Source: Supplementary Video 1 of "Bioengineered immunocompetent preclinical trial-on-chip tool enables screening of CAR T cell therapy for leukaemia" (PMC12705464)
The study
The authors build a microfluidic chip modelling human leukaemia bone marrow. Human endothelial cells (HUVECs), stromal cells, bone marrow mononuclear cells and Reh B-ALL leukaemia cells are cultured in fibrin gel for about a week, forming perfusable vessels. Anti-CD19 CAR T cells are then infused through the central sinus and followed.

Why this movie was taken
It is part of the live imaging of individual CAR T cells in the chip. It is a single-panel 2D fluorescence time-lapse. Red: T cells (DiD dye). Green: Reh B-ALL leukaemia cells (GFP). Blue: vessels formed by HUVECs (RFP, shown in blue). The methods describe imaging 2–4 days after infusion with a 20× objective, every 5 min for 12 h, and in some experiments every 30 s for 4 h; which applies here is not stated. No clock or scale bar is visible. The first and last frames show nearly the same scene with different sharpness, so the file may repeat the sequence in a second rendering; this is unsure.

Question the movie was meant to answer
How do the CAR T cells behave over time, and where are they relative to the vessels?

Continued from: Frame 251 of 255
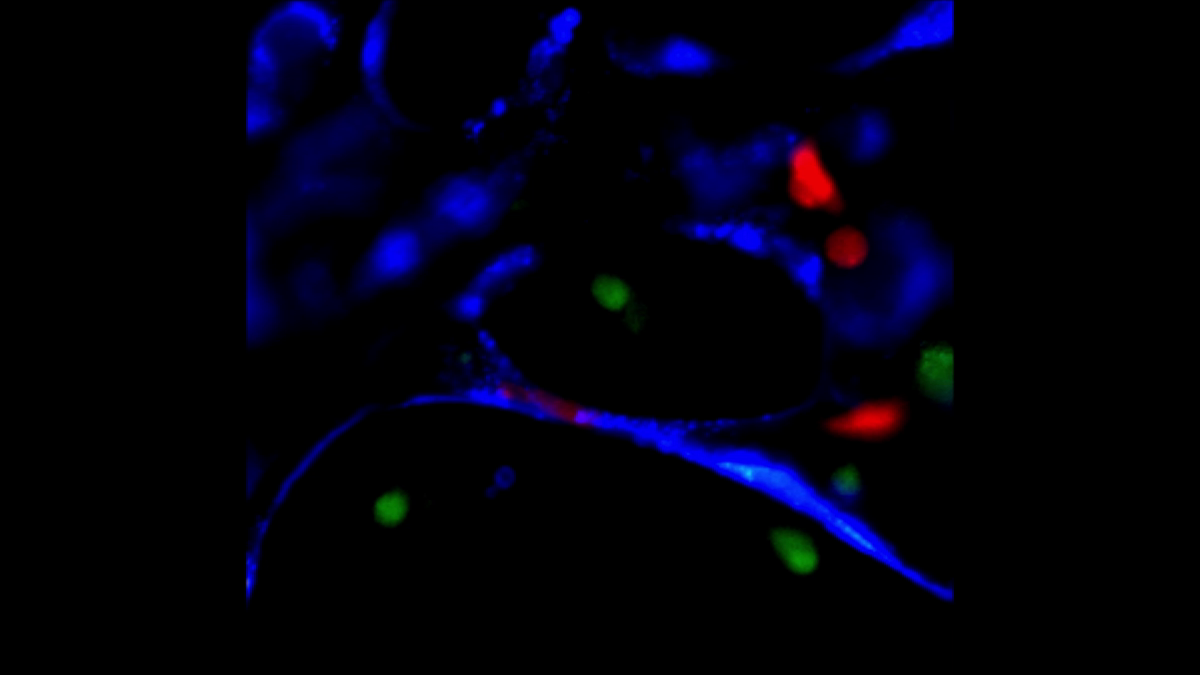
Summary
HUVEC-lined vessels in fibrin form a stable scaffold through which infused CAR T cells search for Reh cells. The T cells push out a front, squeeze through gaps and draw in their rear, probably using actin and myosin. Most DiD-labelled cells stay outside the lumens, crawling along vessel walls, threading between vessels or pausing. One appears to cross into the large vessel (about frames 62–81), crawls within it (81–111), clamps onto the shared wall (121), and exits into the strip between the vessels (126–196). It then moves into wider matrix (211–251). Another repeatedly necks and turns back near the oval vessel.

Reh cells are not passive. One appears to leave the upper-left vessel through its wall (about 41–166) and rounds up outside (206–246); another crawls several diameters along the large vessel's outer face. No killing is seen. The brighter Reh cells keep their GFP, and sudden fading follows image processing. One weak GFP body above the oval vessel came into view (46), then faded (106–166) with no T cell visibly on it, which could be a change of depth or loss.

Frames 1–5 are almost certainly a late time point shown first. The file holds 51 time points, each repeated for five frames. The frame interval is unstated, so I give frames, not hours or speeds.

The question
CAR T cells are mainly perivascular and motile, but heterogeneous: they crawl, probe, turn, pause and apparently cross walls. Frame 51 shows most outside the lumens, near endothelium; frame 81 shows one inside the large vessel beside blurred GFP and another in the shared wall; frame 196 shows the first outside again. T cells in the corner and strip also push fingers across the large vessel's line without entering (116, 126, 246). The round T cell by the oval vessel barely moves.

The movie answers partly. Position relative to vessels is clear in this plane, but depth is not, so crossings remain probable rather than proven. Lasting contact, killing, speed and overall fractions cannot be established from one small field, and lumen entry at infusion was not seen.

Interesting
First, one T cell apparently re-enters a vessel and leaves by another site (62–196), while a Reh cell apparently leaves a different vessel (41–166). Traffic across this endothelium may therefore run both ways for T cells and include leukaemia cells, which cross HUVEC layers toward CXCL12 in other work (PMC6756064). I am fairly confident in the paths, less in true crossing. Confocal z-stacks with a junction or basement-membrane label would test it, with integrin and CXCR4 blockade testing adhesion and guidance.

Second, T cells become dumbbells, stall with a bulky rear, then pass suddenly (151–196) or reverse (111–121, 196–246). The nucleus may limit which gaps they can use, as nuclear stiffness does in artificial constrictions (PMC11894099). The shapes are clear; the cause is a guess. Nuclear dye, varied fibrin density and myosin inhibition would test it.

Third, T cells pass close to Reh cells without visible arrest (81–111), one probably touching its neighbour for only one or two time points (226–231). In the study's own killing movie, by contrast, a T cell stays at a Reh cell for most of the recording before the GFP vanishes abruptly. Here T cells may miss contact in depth, or CD19 may be low or CAR signalling weak. I am confident only that no lasting engagement is visible. Three-dimensional imaging with calcium and caspase reporters, CD19 staining and CD19-negative Reh controls would separate these.

